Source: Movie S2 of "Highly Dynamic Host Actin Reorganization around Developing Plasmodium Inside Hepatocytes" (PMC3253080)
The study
The authors infect human hepatoma cells (Huh7) with sporozoites of the rodent malaria parasite Plasmodium berghei, which develops inside a parasitophorous vacuole in the host cell. They film living cells at different times between 3 and 34 h post infection (p.i.) to examine the host cytoskeleton near the parasite, using cell lines with labelled actin or labelled tubulin.

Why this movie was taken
It is part of the basic description of the actin line. The Huh7 cells stably express mCherry::β-actin, which labels host actin; the parasite expresses GFP. No drug or knockdown is stated for this movie. Left panel: merge, host actin red and parasite green. Right panel: the mCherry::β-actin channel alone, in grey. Widefield fluorescence, 63× objective, one image every 20 s; the printed clock runs from 11.62 to 11.83 h p.i. (about 13 min, 40 frames). The clock is in hours, so neighbouring frames can show the same time. Scale bar 10 µm.

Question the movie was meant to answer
Does the distribution of host actin around the developing parasite change over time, and if so, where, when and in what form?

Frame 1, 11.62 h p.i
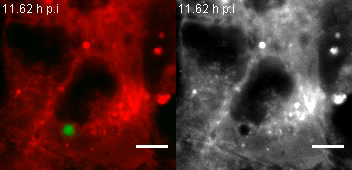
A rounded *P. berghei* liver-stage parasite sits in a living Huh7 hepatoma cell, close against one end of the host nucleus, which is the large kidney-shaped area nearly devoid of mCherry::β-actin. From other work, the sporozoite enters by invaginating the host plasma membrane, then rounds up and grows inside a parasitophorous vacuole whose membrane faces the host cytosol. That membrane is where host actin could assemble. The host constantly cycles β-actin between soluble monomers and filaments, which support the cortex and stress fibres and act on endosomes and other membranes. The reporter labels both pools, so a local rise suggests polymerisation or recruitment but does not prove it.

At 11.62 h the GFP parasite is a compact sphere about 3–4 µm wide, consistent with a transformed parasite before major growth. It leaves a matching hole in the actin signal, as expected if host actin stays outside the vacuole. No bright actin coat is evident around it, only signal similar to the nearby cytoplasm, though widefield blur could hide a thin shell. The host's actin is otherwise uneven: fine fibres run below the parasite, and puncta and a dense patch fill the cytoplasm by the nuclear indentation, possibly vesicle-associated actin or reporter aggregates. Time will show whether actin gathers at the vacuole.

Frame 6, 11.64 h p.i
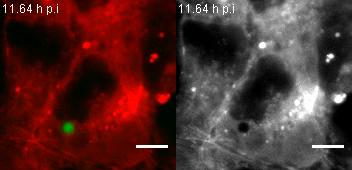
Over these roughly 100 seconds the host remodels actin away from the parasite, while the vacuole surface stays quiet. The dense mCherry::β-actin patch beside the nuclear indentation becomes broader and more continuous, and it now reaches the nearby cell edge as a sharper bright tip. This builds over successive frames, so it is more than flicker. It probably reflects cortical actin assembly or contraction drawing filaments together, though cell thickening or a slight focus change could add to it.

The small puncta between this patch and the parasite rearrange within 20 s steps, some briefly looking elongated. That fits mobile endosomes or vesicles carrying actin better than fixed aggregates, at least for the moving ones. Fibres near the cell base look crisper, possibly from focus alone.

The GFP parasite keeps its size and its place by the nucleus, and its actin-free hole gains no lasting bright rim. Active host actin turnover elsewhere has therefore not yet produced a visible coat on the vacuole.

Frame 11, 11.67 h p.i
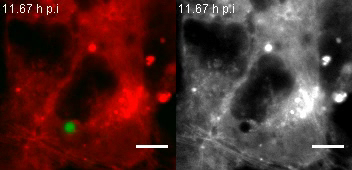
The host rearranges the actin accumulation near the cell edge without measurably losing it, while the parasite's vacuole remains without a clear coat. The dense mCherry::β-actin patch beside the nuclear indentation is still compact at first, then develops darker gaps and a clumpy outline, and its sharp tip becomes a rounder lobe. The bright area changes by only about 4%, although the display is saturated in its core and could hide a modest loss. Sliding or regrouping of filaments, or movement of actin-bearing vesicles within the patch, therefore fits better than net disassembly.

The large punctum near the far end of the nucleus travels about 1.5 µm along the nuclear border, more than the slight field drift. Slow vesicle transport or cytoplasmic flow could carry it.

The GFP parasite keeps its size. Faint actin signal touches the side of its vacuole facing the puncta, but a hint of it was there before, so recruitment remains unproven.

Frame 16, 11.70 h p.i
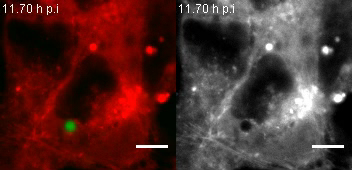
The host keeps a small amount of actin beside the parasitophorous vacuole without building a coat. Of the two faint mCherry::β-actin strands on the side facing the puncta, the one farther from the nucleus fades, whereas the one between vacuole and nuclear end persists. A small actin spot also appears next to the vacuole on the side away from the nucleus and stays there for more than a minute. It could be a docked vesicle or a local filament patch, and a vesicle merely passing would probably have left sooner.

The dense patch by the nuclear indentation stays clumpy, with nearly constant bright area, so its changing texture probably reflects internal rearrangement.

Actin also becomes more distinct in a band along the opposite flank of the nucleus, probably cortex near a cell–cell border. Basal fibres look softer as the band sharpens, so a small focus shift may explain part of this. The fine streak over the nucleus gives way to mottled signal, perhaps for the same reason.

The GFP parasite keeps its size and position.

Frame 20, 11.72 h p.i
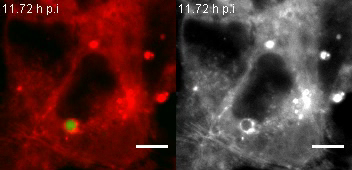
The host abruptly gathers actin around the parasitophorous vacuole. Assembly starts one-sided: mCherry::β-actin first builds a small patch at the side away from the nucleus and toward the cytoplasmic puncta, while the dark hole becomes slightly grey. Within the next 20 s a nearly complete ring closely surrounds the GFP parasite, thickest on that same side. The hole turns clearly grey, consistent with actin above and below the parasite, as in a shell.

This speed and spread fit local filament nucleation, probably at the vacuole membrane. In other work, phagosomes holding a yeast pathogen show transient "actin flashes" of 1–2 min or longer, driven by WASP and Arp2/3 (PMC2920849), but this movie does not identify the nucleator or the purpose. Focus shifts slightly in the same steps and could sharpen the ring, though it hardly explains such a bright new structure.

The patch by the nuclear indentation shrinks over the same 40 s, leaving distinct puncta. The two structures might compete for monomers, but focus could contribute and no transfer is visible. The parasite keeps its size, so growth did not trigger this.

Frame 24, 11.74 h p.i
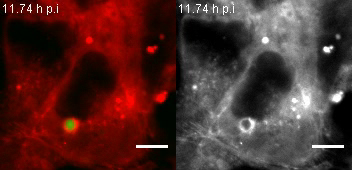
The host completes its actin shell around the parasitophorous vacuole and holds it for at least 80 s. mCherry::β-actin first remains strongest on the side facing the cytoplasmic puncta, then spreads into a thicker, more even ring that peaks about 40 s after it formed. By 11.74 h the ring is still closed, but its side away from the puncta has lost roughly a third of its added signal, so the shell is becoming one-sided again. Its persistence makes a passing focus shift a poor explanation for the ring. Filaments probably nucleate first on one side, then around the whole vacuole membrane, and begin to turn over fastest where there are fewest.

A hollow ring about 1 µm across, at the edge of the patch by the nuclear indentation, blurs by 11.74 h. It could be an actin-coated endosome, which would suggest that the host coats other membranes similarly, but its identity is unknown.

That patch shrinks further while the vacuole ring fills out. Competition for actin monomers therefore remains possible, although the slight focus change could also reduce the patch. The GFP parasite keeps its size and place.

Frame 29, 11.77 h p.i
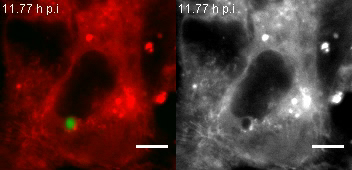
The host now dismantles the actin shell around the parasitophorous vacuole, and the parasite inside is temporarily deformed. The mCherry::β-actin ring is still closed one frame into the interval, then thins over about 80 s, more slowly than it assembled. It fades first on the side away from the cytoplasmic puncta, leaving a clumpy arc on the side facing them, where it was thickest. As the coat becomes lopsided, the GFP parasite changes from round to slightly oval: its width across the arc falls from about 3.2 to 2.8 µm, and the actin-free hole narrows the same way. The remaining actin probably presses on one side of the vacuole, though a tilt or blur from the bright arc could add to the effect.

The hole darkens again, as expected if the actin above and below the parasite also goes. Basal fibres soften, so focus shifts somewhat, but the remaining arc stays crisp. Probably nucleation at the vacuole membrane stops and filaments depolymerise, perhaps with cofilin, ending last where nucleation was strongest.

The patch by the nuclear indentation recovers slightly as the shell fades, which keeps monomer competition possible but unproven. The 1 µm ring there reappears, so its earlier blurring was not proof of loss.

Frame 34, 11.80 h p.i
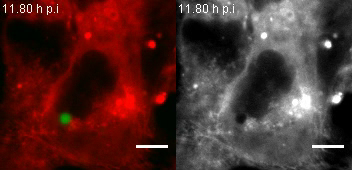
The host finishes clearing the actin shell, and the vacuole then jumps away from its last actin and rounds up. A thin mCherry::β-actin rim with a residual arc persists for one more frame, with the GFP parasite still slightly oval. In the next 20 s step the rim goes, and the parasite jumps about 1.5 µm along the nuclear end, directly away from the arc, then creeps to a total of roughly 2.2 µm. It regains its round outline in the same step. The nucleus and neighbouring cells move no more than about 0.3 µm, so this is not field drift.

The clumpy actin stays near the vacuole's old position, partly filling the place it left, so the vacuole separates from its actin rather than carrying it along. A squeezed vacuole slipping away from one-sided actin would explain the direction and the return to a round shape. Release of a tether, cytoplasmic flow or motor transport is also possible, and timing alone cannot decide.

The patch by the nuclear indentation and its 1 µm ring persist, so removal of actin is not cell-wide.

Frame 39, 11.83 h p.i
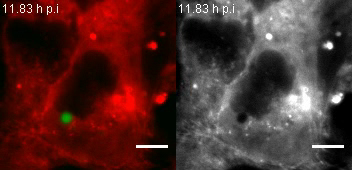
The host leaves the parasitophorous vacuole uncoated, and the actin left beside it largely disperses. The clumpy mCherry::β-actin near the vacuole's old position loses more than half of its excess signal over about 100 s, leaving a weak streak and a few separate puncta. Those puncta look crisper while the clump fades, so blur alone is a poor explanation. This favours continued filament disassembly after the shell broke up, probably with some actin-bearing vesicles moving off.

The GFP parasite stays round at its new site by the nuclear end, moving no more than the small field drift. Its displacement was therefore brief and coincided with the end of the coat, which fits a released tether or a short push better than sustained transport, without proving either.

Elsewhere, the border with the neighbouring cell sharpens into a thin line and the actin ring of about 1 µm becomes clearer, perhaps partly through focus. The dense patch persists, and the round body beside it broadens but stays separated from it by a dimmer gap. Over this movie, then, the vacuole gains and loses one actin coat within minutes, and the parasite recovers from a brief deformation and displacement with its GFP signal kept.

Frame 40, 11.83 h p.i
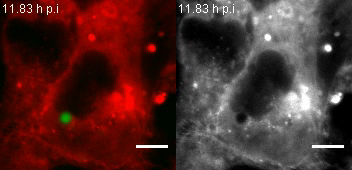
The host makes no new actin coat on the parasitophorous vacuole in these last seconds. The GFP parasite sits round in a dark, sharply bounded hole with no mCherry::β-actin rim, and it shifts only as far as nearby puncta do, so its earlier displacement is not continuing. A weak remnant of actin still lies beside it. The vacuole membrane therefore seems to have returned to its uncoated state, though the movie ends too soon to show whether such bursts recur.

The 1 µm actin ring beside the nucleus blurs within this single step while the neighbouring patch and round body persist, so a small focus change or movement of the ring explains this better than disassembly.

Beyond the far end of the nucleus, a faint actin ring a few micrometres wide, without parasite GFP, is still present as it was in earlier frames. It could be a membrane ruffle or a coated vesicle, and the movie does not identify it.

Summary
A Huh7 host cell keeps β-actin cycling between monomers and filaments, and a *P. berghei* parasite lies beside its nucleus inside a vacuole whose membrane faces this actin pool. From 11.62 to about 11.71 h p.i., the vacuole excludes mCherry::β-actin and has no coat, only faint strands and a small spot beside it. At about 11.72 h, actin first gathers as a patch on one side and within the next 20 s forms a nearly closed shell. The shell peaks at 11.73 h, fades first on the side away from the cytoplasmic puncta, is a one-sided arc by 11.77 h and is lost by about 11.78 h. Local nucleation followed by depolymerisation probably explains this cycle of 3 to 4 min, as in the actin flashes described on phagosomes (PMC2920849). While the coat is lopsided, the parasite becomes slightly oval. As the last rim goes, it jumps away from the arc, rounds up and settles about 2 µm away. Residual actin beside its old site largely disperses by 11.83 h. The parasite keeps its GFP throughout, so this episode causes deformation but no visible loss of the parasite within the period.

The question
Yes: host actin around the parasite changes over time, as one transient shell at the vacuole surface. The vacuole is uncoated at 11.62 and 11.67 h, enclosed by a ring at 11.72 and 11.74 h, partly coated at 11.77 h, and bare at 11.80 and 11.83 h, with clumpy actin beside it at 11.80 h. The movie answers clearly for this parasite, because the ring lasts through several frames and is too bright for a passing focus shift. It answers only partly for the parasite population: one vacuole over 13 min cannot show how often this happens. A companion movie of the study, which appears to show the same cell later, suggests that it can recur: actin gathers strongly and mostly on one side from about 12.39 h. Widefield imaging of total β-actin does not prove filaments or resolve the membrane involved.

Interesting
First, the parasite is narrowed from about 3.2 to 2.8 µm while its coat is one-sided, then moves directly away from the remaining actin and rounds up. One-sided actin may squeeze and push the vacuole, or a tether may be released. I am confident of the movement, fairly confident of the mild deformation, and not of the cause. In the later companion movie the parasite is deformed much more strongly during the longer actin event and its GFP is lost at about 14.25 h, so such events may sometimes accompany parasite death, though which causes which is open. Tracking many vacuoles in 3D, with and without acute Arp2/3 or myosin inhibition and with a parasite viability marker, would test this.

Second, the shell starts, is strongest and lasts longest on the side facing the actin puncta. Vesicles there might deliver nucleators or membrane, or that side of the vacuole membrane might differ. My confidence is moderate to high for the asymmetry and low for the mechanism. Other parasites in companion movies show one-sided actin too. Fast confocal imaging with Arp3, endosome and vacuole-membrane markers would show what arrives first.

Third, actin rings without parasite GFP lie elsewhere in the field: one about 1 µm wide beside the nucleus, and a larger, fainter one beyond its far end that is present from the start. The host may coat its own endosomes or macropinosomes similarly, but focus changes limit my confidence. In addition, the dense actin patch by the nuclear indentation shrinks as the shell forms and partly recovers as it fades, which would fit a shared monomer pool, although focus also shifts then. Dextran uptake, Rab markers and uninfected controls would identify the rings.

